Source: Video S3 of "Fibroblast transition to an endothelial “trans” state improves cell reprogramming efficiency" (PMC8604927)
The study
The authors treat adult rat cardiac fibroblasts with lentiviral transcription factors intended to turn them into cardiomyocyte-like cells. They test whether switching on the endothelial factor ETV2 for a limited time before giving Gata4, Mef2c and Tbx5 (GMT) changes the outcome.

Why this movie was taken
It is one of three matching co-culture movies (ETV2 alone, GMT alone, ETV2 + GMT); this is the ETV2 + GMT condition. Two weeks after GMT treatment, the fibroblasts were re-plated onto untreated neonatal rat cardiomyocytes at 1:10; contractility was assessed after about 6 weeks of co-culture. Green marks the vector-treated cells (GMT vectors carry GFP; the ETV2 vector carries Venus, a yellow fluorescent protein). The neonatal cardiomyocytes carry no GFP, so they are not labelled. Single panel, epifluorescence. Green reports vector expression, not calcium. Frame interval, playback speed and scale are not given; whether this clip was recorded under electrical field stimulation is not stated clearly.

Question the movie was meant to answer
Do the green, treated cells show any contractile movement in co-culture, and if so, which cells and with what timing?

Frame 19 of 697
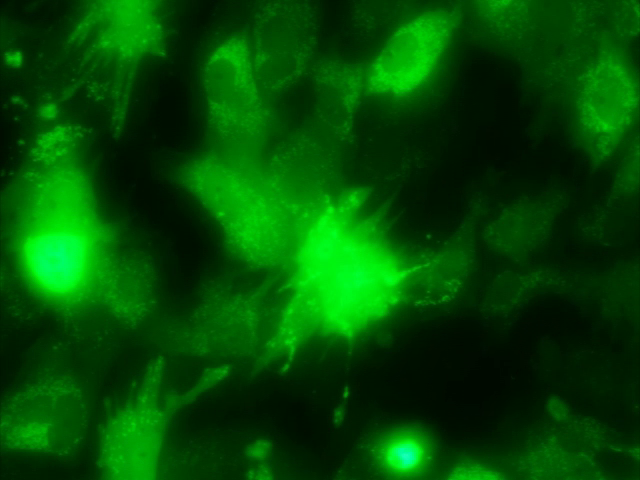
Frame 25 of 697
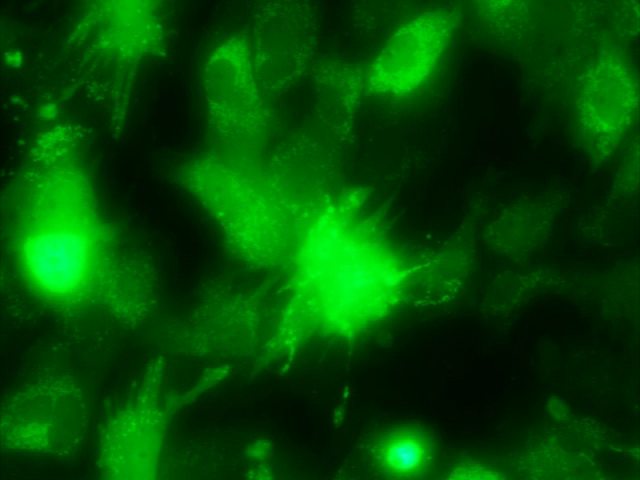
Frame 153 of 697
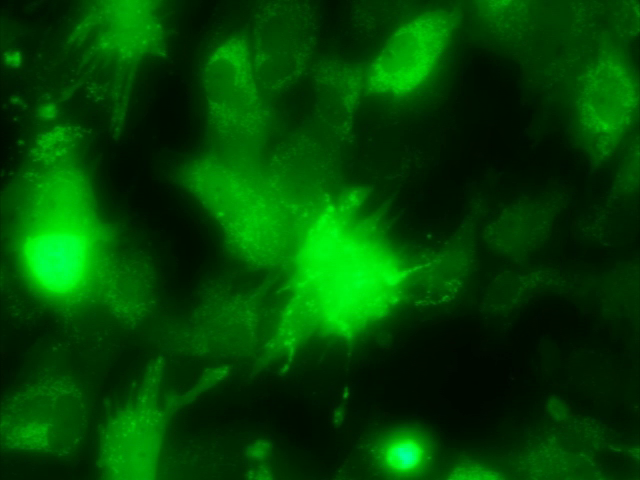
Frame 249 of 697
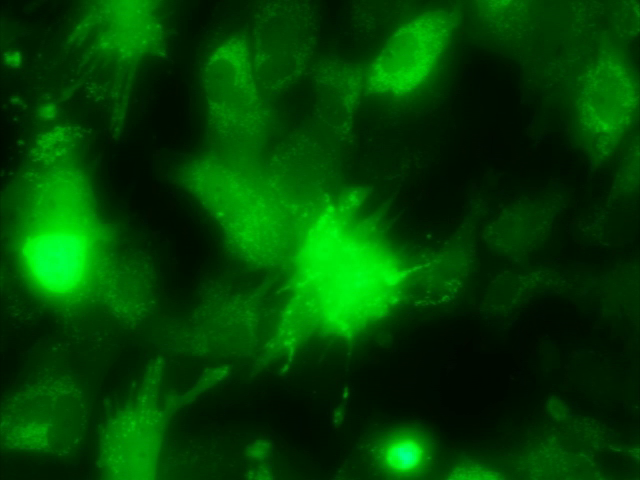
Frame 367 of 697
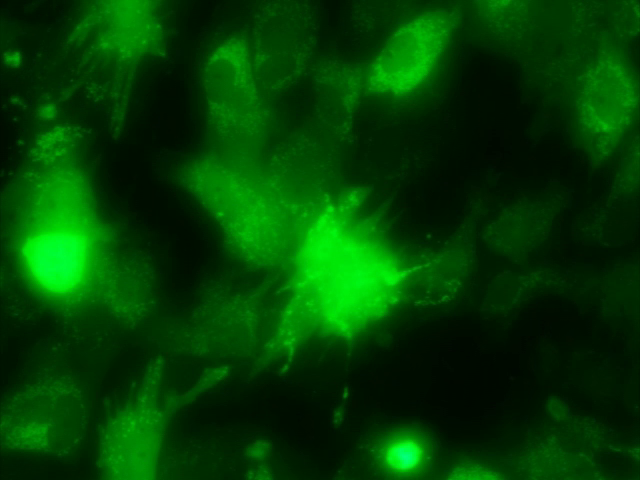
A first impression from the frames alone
Two separated treated cells share each beat, while the treated cells between them do not shorten. In the frames, both cells start every stroke within a fraction of a frame, each toward its own centre, and their intervals lengthen and shorten together. No visible treated cell between them contracts. Established: coupled cardiac tissue can share one action potential, and non-contracting cells can carry current over short distances through gap junctions. Inference: the link is an unlabelled cardiomyocyte network, a conducting but non-contracting treated cell, or a field stimulus reaching both cells. The second option would mean that some treated cells are electrically coupled without being mechanically active, which a contraction assay would miss.

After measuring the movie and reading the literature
Two treated cells beat together, neighbours are only pulled
In one movie of reprogrammed green cells on unlabelled beating heart cells, 2 of 19 measured green regions contract together on all 28 measured beats while the five in the gap between them are still or passively pulled, which is expected if unseen heart cells or a stimulator drive both.

What this movie cannot show comes first: there is no pacing record, no voltage or calcium signal and no label on the cardiomyocytes, so the cause of the synchrony is untested. What it can show is which green cells move, and when.

Of 19 green regions measured in this single field, two contract. The central cell loses about 6% of its area per beat and the fringed cell about 1%, each drawn toward its own body. They start within 0.4 frame of each other on all 28 measured beats, and their intervals agree at r=0.986.

The five green regions in the gap are quiet but not motionless. None loses area. Four narrow slightly on one axis: three by about 0.15%, and one by 0.5% while stretching 1.8% on the other. Cells attached to or near a contracting cell narrow by up to 1% in the same manner, with net area gain and one-way movement. This is what passive pulling looks like. One cell outside the gap, F, is ambiguous. Injected 0.5% shortening was recovered in every region. The safe claim is no net contraction in 5 of 5, rather than no shortening at all, and it says nothing about excitation.

Some timing evidence counts against exact simultaneity. The fringed cell reaches half-rise slightly later on 28 of 28 beats, by about 0.2 frame. Regression over the whole waveform gives only 0.02, and the fringed cell differs almost as much between its own top and bottom. No direction of conduction follows.

In the ETV2-alone and GMT-alone movies, 0 of 69 patches shows a strong rhythm, against 20 of 48 here. Weak peaks near the beat period in the ETV2 movie remain below threshold.

The likeliest driver is the tenfold excess of unlabelled cardiomyocytes, or the field stimulation described in Methods. The intervals lean against a fixed clock, inconclusively. Current passing through still green cells is possible, since fibroblasts can bridge cardiomyocytes with delays of a few milliseconds, but no measurement here favours it. Nor is it certain that the green cells make the force rather than cells beneath them.

The paper reports ~3% of treated cells contracting with surrounding cardiomyocytes, citing this clip, and Fig 3e shows this field. What remains new is one pair's timing and five neighbours' strain. Conduction by partly reprogrammed cells is already proposed elsewhere. The observation is sound and its explanation is ordinary.

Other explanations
1) Field stimulus (~35%, inside the common driver). For: Methods describe a Grass S5 stimulator for these measurements. Against, weakly: interval variation 3.2% with lag-1 correlation +0.28, where fixed clock plus independent jitter gives -0.72 to -0.19; uneven frame timing could imitate this, and contraction widths did not settle it.
2) Still green cells carry the current (~7%). For: Gja1 mRNA is raised after GMT; fibroblast inserts conduct up to 300 um; the small same-sign lag on 28 of 28 beats is compatible. Against: no electrical signal; the lag fails one estimator and is matched by differences inside one cell. One or two fibroblasts delay conduction by about 3 or 11 ms; with the frame rate unknown this neither demands nor excludes a relay.
3) One cell tows the other (<2%). Against: two convergent fields; gap motion is small, and regions D and E are drawn toward the central cell.
4) Weak active contraction in some neighbours (~5%). For: real one-axis narrowing of 0.15-1.0% in A, B, D, E, F, G, J, K and M. Against: in all but F area is unchanged or grows, and most move one way toward a contracting cell, as a passive stretch would. F remains ambiguous.
5) Drift, focus or compression (<1%). Against: local, opposed, repeating motion; 20 of 48 patches here against 0 of 69 in controls.
6) An unlabelled cardiomyocyte under the green cell, or a cardiomyocyte labelled by fusion or vector carry-over (~10-15%, compatible with the common driver): untestable with one green channel.

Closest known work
Nearest: PMC8604927 (source, opened), which already claims synchrony with surrounding cardiomyocytes for this clip. What is left as new: only the measured timing of one pair (28 beats) and the strain of the still neighbours (5 gap regions, one field).
PMC9259667 (opened): same assay with other factors in human cells; ~5% contract synchronously with rat cardiomyocytes.
PMC3123623 (opened): cardiomyocytes synchronised through one or two fibroblasts, delays about 3 and 11 ms; recorded electrically, unlike here.
PMC10538996 (opened, review): fibroblast inserts conduct up to 300 um, citing Gaudesius 2003 (original not opened).
PMC3564921 (opened): myofibroblasts engineered with Kir2.1, Nav1.5 and Cx43 restore conduction velocity; not reprogrammed.
PMC13008095 (opened): partial chemical reprogramming proposed to restore conduction without full contractile maturation; closest to the novel reading, with optical mapping.
PMC10920281 (opened): myofibroblast coupling slows conduction.

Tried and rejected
Towing by one cell. My earlier statement that gap cells change by 0.1% or less: withdrawn, since principal strains show one-axis narrowing up to 0.5% in the gap and 1.0% in an attached cell. A conduction lead: same sign on 28 of 28 beats by half-rise, but 0.02 frame by regression and 0.15 within one cell, so no direction is claimed. Interval jitter against pacing: inconclusive. Row-by-row readout as a cause of the lag: no clear row trend. Hidden beating in controls: 0 of 69 patches above threshold, weak peaks near 23-25 frames noted. Time scale from Fig 3e: not transferable.

